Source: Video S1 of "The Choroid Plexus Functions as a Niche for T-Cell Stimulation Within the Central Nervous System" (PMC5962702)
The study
The authors ask how CD4 T cells in the cerebrospinal fluid (CSF) relate to the choroid plexus, the tissue in the brain ventricles that makes most of the CSF. They inject T cells into mouse ventricles and also coculture T cells with isolated choroid plexus.

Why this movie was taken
It belongs to the ex vivo coculture part. Intact choroid plexus from untreated Cx3cr1 GFP/WT mice was kept in artificial CSF with T cells activated for 24 h under Th1 conditions. Green: GFP in CX3CR1+ cells of the choroid plexus (myeloid cells). Red: SNARF-1, a dye loaded into the T cells. Grey: transmitted light. Single panel, live confocal imaging; z-stacks were taken every 10 min, and the caption gives a 3.5 h time lapse. No clock is printed. Scale bar 50 µm. Unsure: whether frames are projections or single planes, when in the coculture filming began, and whether the field stays the same, as the first and last frames look different.

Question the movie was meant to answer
How do the T cells behave over time relative to the CX3CR1+ cells and the choroid plexus surface?

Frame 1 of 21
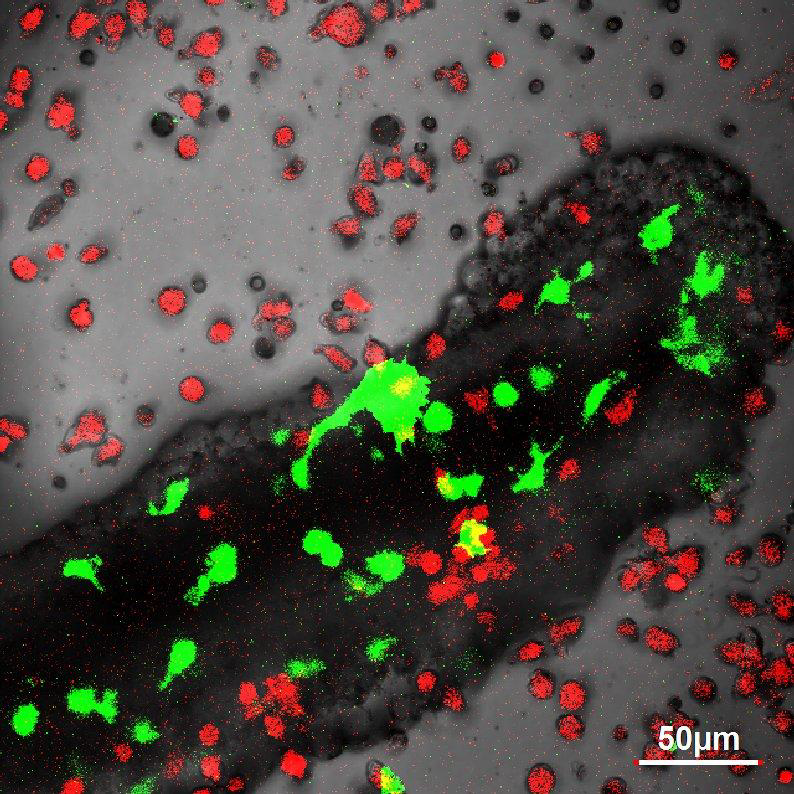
The choroid plexus frond here is a sheet of secretory epithelium, its rounded cells visible as a cobbled margin, wrapped around a vascular stroma. In life the epithelium's apical face secretes CSF and its tight junctions form the blood–CSF barrier. CX3CR1-GFP marks resident myeloid cells; in untreated reporter mice most lie in the stroma and fewer are epiplexus (Kolmer) cells on the CSF-facing surface (PMC11036653), but this view alone cannot assign each cell to a layer. Isolated in artificial CSF, the tissue has no blood flow, so the added Th1-activated T cells meet it chiefly from the CSF side. The experiment asks whether they ignore it, adhere, crawl, gather around myeloid cells or enter.

At the start, many SNARF-1-loaded T cells still lie in the surrounding fluid, some round and others elongated or irregular, as motile lymphoblasts can be. Others already overlie the frond, including a dense group around one GFP+ cell and a second group with little GFP nearby. The myeloid cells range from rounded to branched, and one GFP+ body about 65–70 µm long, perhaps several touching cells, spreads a broad fan at the epithelial margin, beside T cells, and trails a tail over the tissue. Where GFP and SNARF-1 coincide, contact, uptake or mere stacking in depth are all possible; one time point cannot show recruitment or entry.

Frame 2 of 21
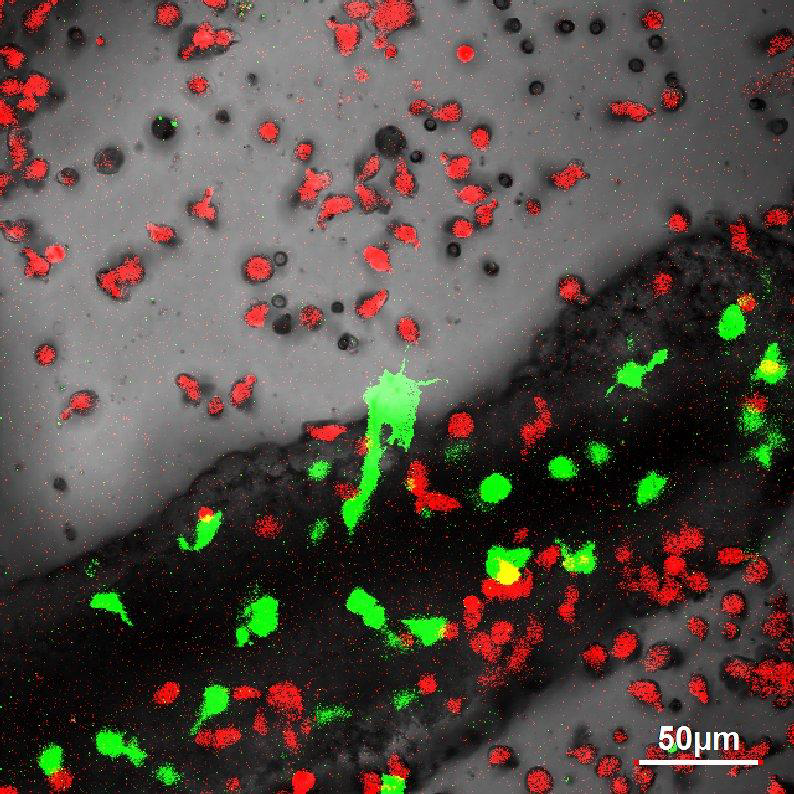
The largest CX3CR1+ myeloid body is now stretched between the frond and the fluid. Its tail travels with the tissue, while its broad end projects past the epithelial margin and bears filopodia-like processes that are longer than the single fine one it had before. The frond itself slid roughly 20 µm and rotated during the interval, carrying most GFP+ cells and this body's tail with it, but the outer edge of the broad end shifted only about 5 µm. Adhesion to something outside the frond, probably the dish, would explain this, perhaps combined with active protrusion. That favours a CSF-facing, epiplexus-like position.

T cells in the fluid changed shape and place while the settled dark bodies barely moved, consistent with active crawling. The group near the GFP+ cells travelled roughly with the frond, suggesting adhesion, though its members rearranged; T cells still abut or overlap several myeloid cells. The lower group looks looser. The frond also slid over T cells along its lower edge, so extra overlap there is not recruitment.

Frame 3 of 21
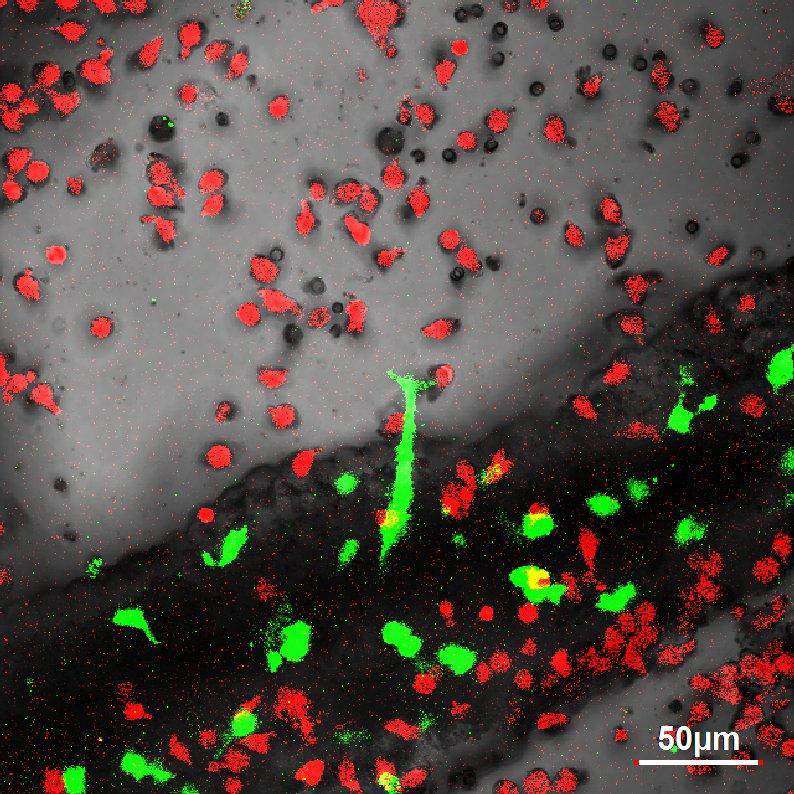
The large CX3CR1+ myeloid body is now under visible strain. Its tail moved about 15–20 µm with the frond, which slid on again in the same direction, while its outer end stayed put in the fluid. The broad body has collapsed into a strap about 80 µm long ending in a small splayed foot. This supports two-ended adhesion, to the frond and probably the dish; the spread part has likely detached or retracted, with active contraction possibly adding to the pull. T cells lie against its foot, shaft and tail.

Contacts elsewhere are changing. After allowing for the slide, one rounded myeloid cell has gained an overlapping T cell, while two neighbours have lost theirs and become more compact. That suggests brief T cell–myeloid encounters. One cell still overlaps SNARF-1, although the T cell mass beneath it has dispersed, so prolonged contact or engulfment remains possible. A T cell over the frond has a narrow trailing stalk, perhaps a crawling cell's uropod. Entry cannot be judged.

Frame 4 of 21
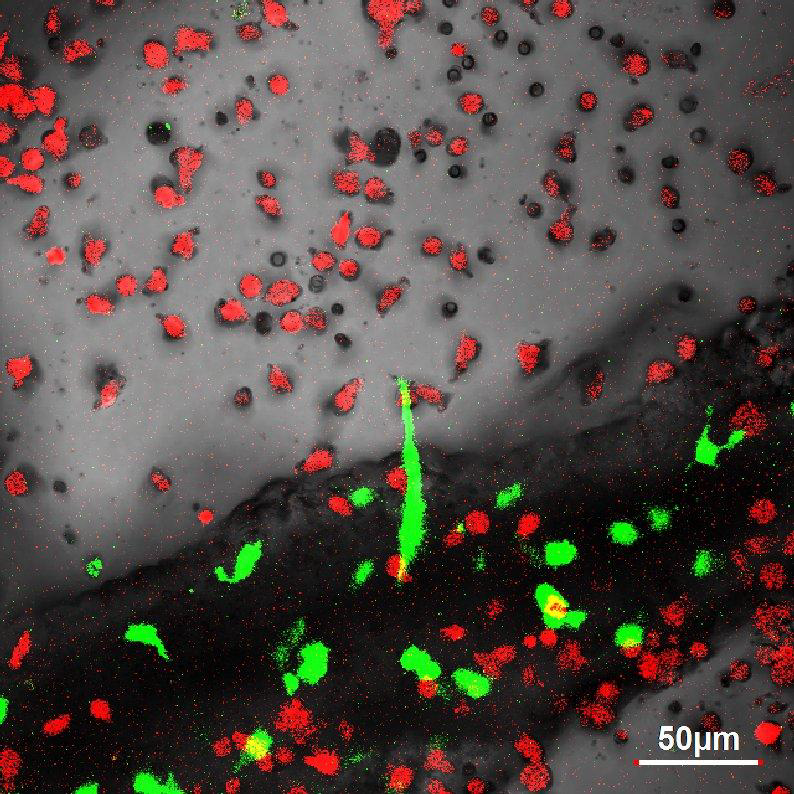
The large CX3CR1+ myeloid body is losing its hold outside the frond while keeping its tissue-side attachment. The frond slid and rotated another 10–15 µm and carried the tail with it, yet the outer tip barely moved. The splayed foot has narrowed to a point, and most of the cell's bulk now lies over the tissue. Detachment under tension, probably helped by actomyosin retraction, would explain this. T cells touch its tip, shaft and tail, but may not be the same individuals as before.

Short encounters continue: the rounded myeloid cell that had just gained a T cell is free again, and a dimmer GFP+ cell nearby has also separated from SNARF-1 signal. A two-lobed cell now meets a T cell, but the frond's slide may have brought them together. The persistent overlap still travels with its myeloid cell and now appears as a SNARF-1 core ringed by GFP. That strengthens the case for durable contact or engulfment, though stacking in depth remains possible.

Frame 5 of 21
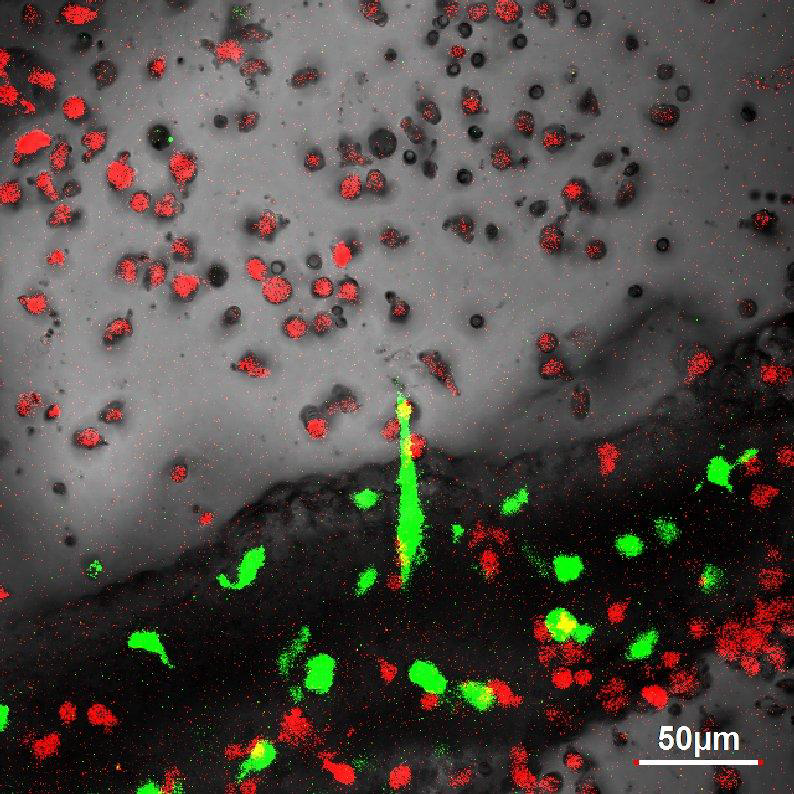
The large CX3CR1+ myeloid body is starting to withdraw its outer end. Its tail moved only about 2 µm, yet the solid tip drew back about 5 µm, leaving a faint thread that is probably a retraction fibre still stuck outside. With the frond sliding less here, active contraction or elastic recoil now explains more of the change. T cells overlap its tip and upper shaft.

Elsewhere, myeloid cells are remodelling. The branched cell has lost one process and keeps another against SNARF-1 signal. The cell with the lasting SNARF-1 core has drawn in its elongated lobe and rounded around it, as expected if it is engulfing a T cell, though depth is unresolved. A neighbour has shed its T cell overlap and elongated, while the two-lobed pair's lower cell has gained a contact.

T cells have massed along the frond's lower edge with almost no GFP nearby. That edge leads the slide and has been overriding T cells in its path, so the crowd may have been swept together; T cell–T cell or tissue adhesion could add to it, without a visible CX3CR1+ partner. Fluid T cells lost about a third of their SNARF-1 signal while still present in transmitted light, so a lost overlap need not be a departed cell.

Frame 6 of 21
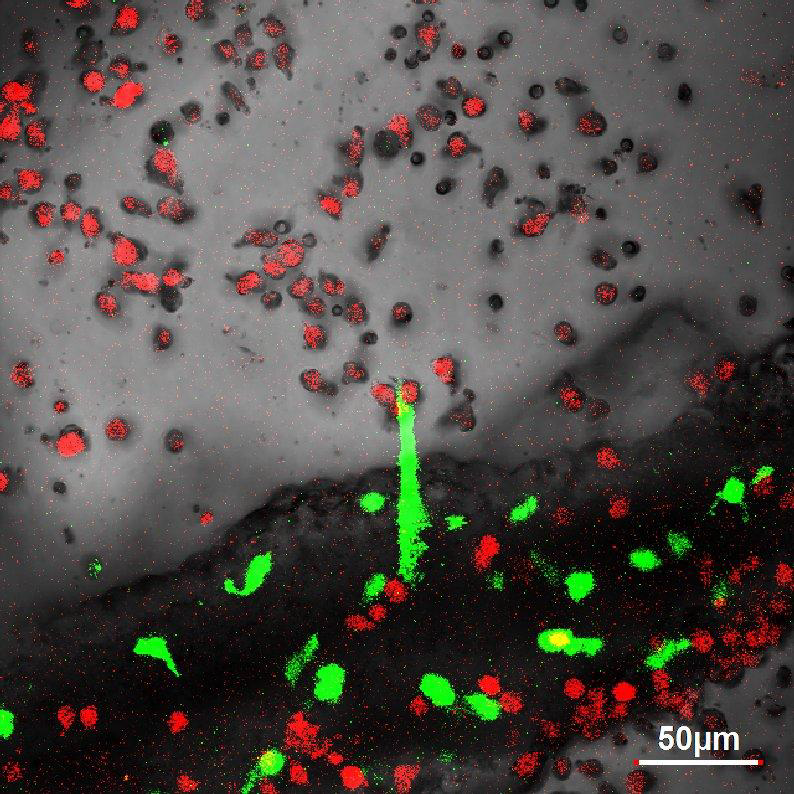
The CX3CR1+ myeloid cell with the SNARF-1 core is changing shape while keeping that core. It has flattened and extended a lobe again, its main body has shifted several micrometres relative to neighbouring GFP+ cells, and the core moved with it. T cells beside and beneath it have left. Shared movement favours internalised T cell material or tight attachment over chance stacking, though whole-cell uptake remains unproven.

A neighbouring myeloid cell has extended a process toward T cells at the frond's edge. The two-lobed pair's lower cell has lost its overlap but still has T cells beside it. The lower-edge T cell mass has spread along the margin, so adhesion there permits movement.

The large myeloid body's withdrawal has stalled: its outer end remains anchored and GFP again fills the thread's position, so the earlier retraction was small or partly reversed. Two T cells now flank this tip, and its tail has lost its overlap.

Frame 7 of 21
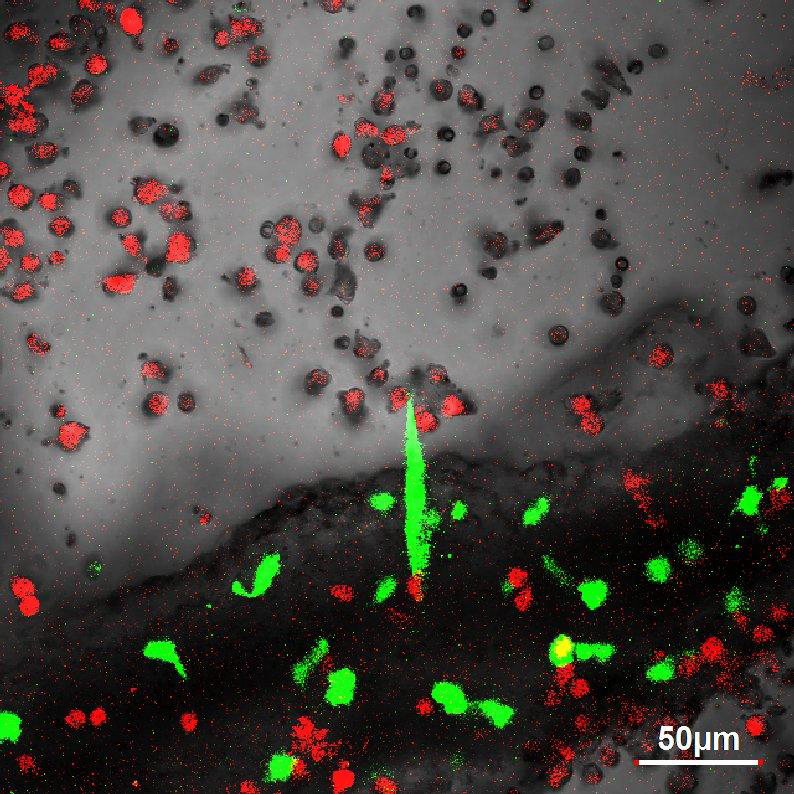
The large CX3CR1+ myeloid body has resumed its withdrawal. Its outer tip followed the frond's roughly 5 µm slide and shortened toward the tissue, so the blunt strap is now a pointed spindle about 75 µm long. The outer anchor has therefore slipped, probably through weakening adhesion plus contraction. T cells still flank the tip, and one now overlaps the tail.

The myeloid cell carrying the SNARF-1 core has rounded up around it, and a gap now separates it from the "lobe" beside it. That lobe may be a neighbouring cell rather than the extension I described. The core stayed with the rounded body, which strengthens the case for uptake or firm attachment, and T cells again touch its underside.

Other contacts remain brief: the lowest myeloid cell's overlap shrank to an edge contact, the two-lobed pair's lower cell is free of T cells, and the process recently extended toward the edge T cells has retracted. The T cell mass at that edge looks thinner, but SNARF-1 is fading across the whole tissue and the edge is sliding out of view, so release of adhesion there is only one possibility.

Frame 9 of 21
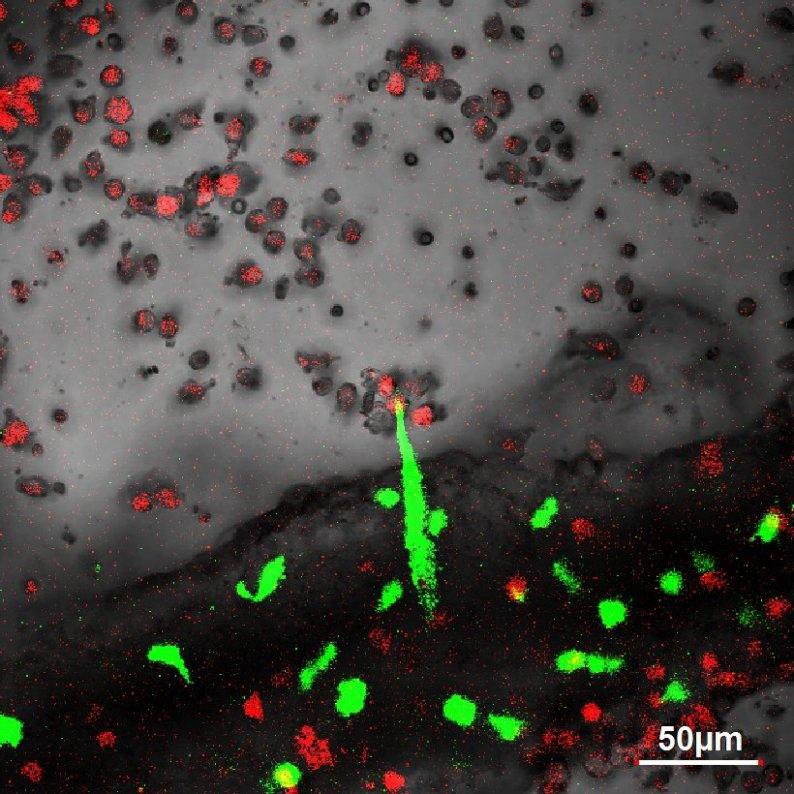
The large CX3CR1+ myeloid body has stopped withdrawing and is being stretched again. Its tail lengthened and thinned as the frond slid and rotated, by about 2–6 µm near it and more farther along, while its tip shifted about 5 µm sideways, against that slide, into a tight knot of T cells. One T cell now overlaps the tip, so T cells may be tugging or anchoring it, though a dish attachment could do the same. Beside the shaft, a small GFP+ cell turned ragged and then closed against it, probably by active migration.

The SNARF-1 core still travels with its myeloid cell, but is smaller and dimmer after the T cells below left. T cells throughout the field have also been losing SNARF-1 signal, so bleaching or dye loss accounts for part of this; the core faded more than they did, which a shift in depth or acidification after engulfment could explain (SNARF-1 is pH-sensitive). The cell has flattened and touches its neighbour again.

Other contacts continue to turn over: a lower-edge myeloid cell was crowded by T cells, then compacted as they separated, while the lowest cell and the one farthest along the frond gained overlaps.

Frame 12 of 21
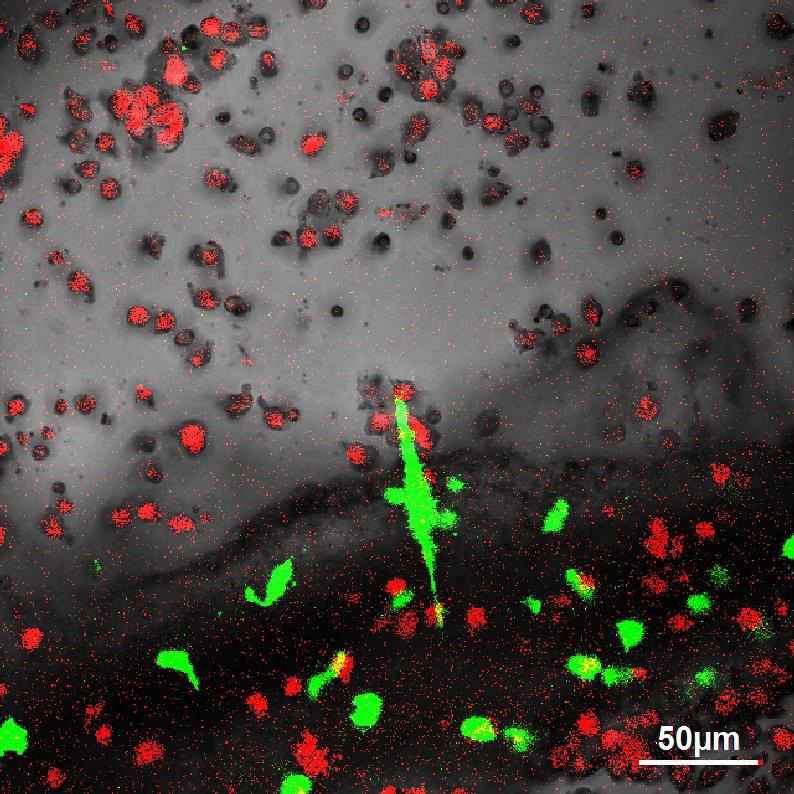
T cell contact is spreading along the large CX3CR1+ myeloid body. The knot at its tip has loosened: one T cell caps the tip, another lies lengthwise against the shaft and others appear around the tail, consistent with T cells crawling on it. Its outer end stayed put, while the tail tapered to a thread and GFP thickened where small GFP+ cells abut the shaft at the epithelial margin. The frond's slide has slowed to 3–13 µm in 30 minutes, so the tail's thinning may also involve retraction.

The SNARF-1 core faded, then brightened again within its myeloid cell. This weakens the idea of digestion and favours a depth change or renewed T cell contact.

One dim myeloid cell kept T cells touching or alongside it throughout; several others appeared to exchange partners. SNARF-1 became easier to detect everywhere in the last 10 minutes, background included, so some new overlaps over the frond may be T cells that were already there but too dim to see. In the fluid, T cells packed into larger clusters without appreciable GFP, probably through T cell–T cell adhesion, so gathering does not require a myeloid cell.

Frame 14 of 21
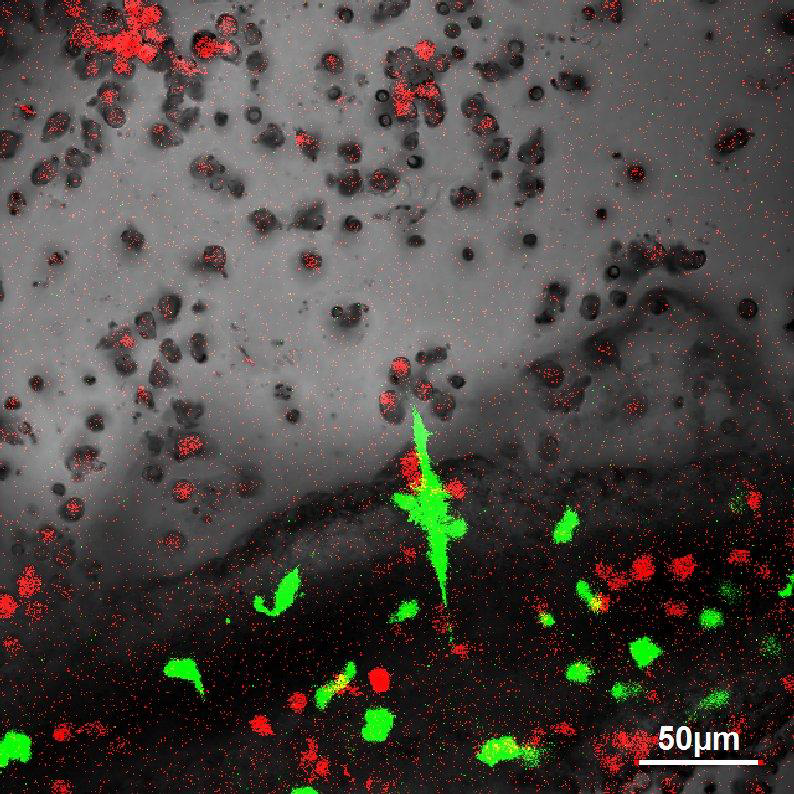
The large CX3CR1+ myeloid body has slipped at its outer end again. It first held on as a faint point, then in the last 10 minutes drew back about 10 µm from the T cells at its tip, which stayed outside. Its tail is still anchored, now as a broken thread following the frond's 5–10 µm slide. GFP has thickened where a small myeloid cell closed against the shaft at the epithelial margin. T cells now touch the shaft nearer the tissue, perhaps having crawled along it, though their identities are uncertain.

Deeper over the frond, the myeloid cell that had carried the SNARF-1 core has almost lost that signal, become more compact and lagged about 9 µm behind the slide, parting from the neighbour it had touched. That suggests active movement; the core could have been released, faded or shifted in depth, so uptake is still unproven. An elongated cell now extends past the T cell signal formerly at its end, and another kept T cell contact throughout.

SNARF-1 also dimmed in many fluid T cells, through focus, bleaching or dye loss, so fading overlap need not mean departure.

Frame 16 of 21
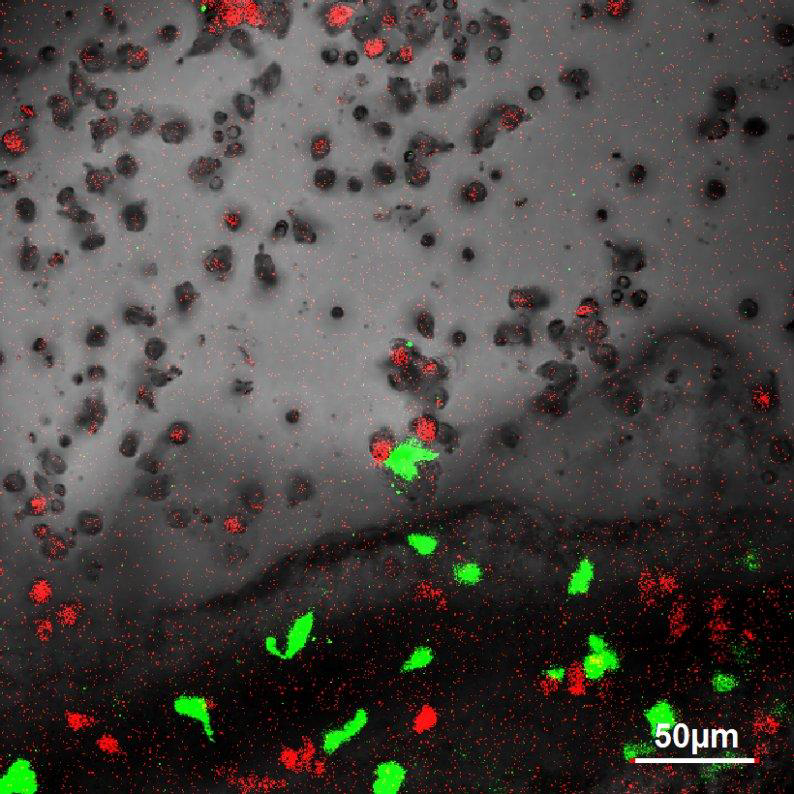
The large CX3CR1+ myeloid body has let go of the frond. Its tail first withdrew about 20 µm from the tissue while the frond barely slid. In the last 10 minutes, as the frond jumped about 15 µm, the whole strap collapsed from both ends: the tail side recoiled outward by roughly 40 µm and the outer tip drew in by about 12 µm. What remains is a compact, pointed body about 20 µm long beyond the epithelial margin, with small GFP+ specks on its tissue side and others among the T cells at its former tip. Tail retraction plus tension probably broke the tissue-side hold, and the specks may be torn membrane. An unlabelled, grainy, cell-sized mass lies on the tissue side of the freed body, perhaps spread cytoplasm low in GFP or an epithelial cell pulled away with it. Two T cells flank the freed body, so they or the dish could be holding it.

Two small GFP+ cells stayed with the frond, showing that much of the thickening at the shaft was neighbouring cells.

Over the frond, the elongated cell lost its T cell overlap. Another myeloid cell has apparently moved against the slide to join a neighbour beside T cells, suggesting active migration, though their identities are uncertain.

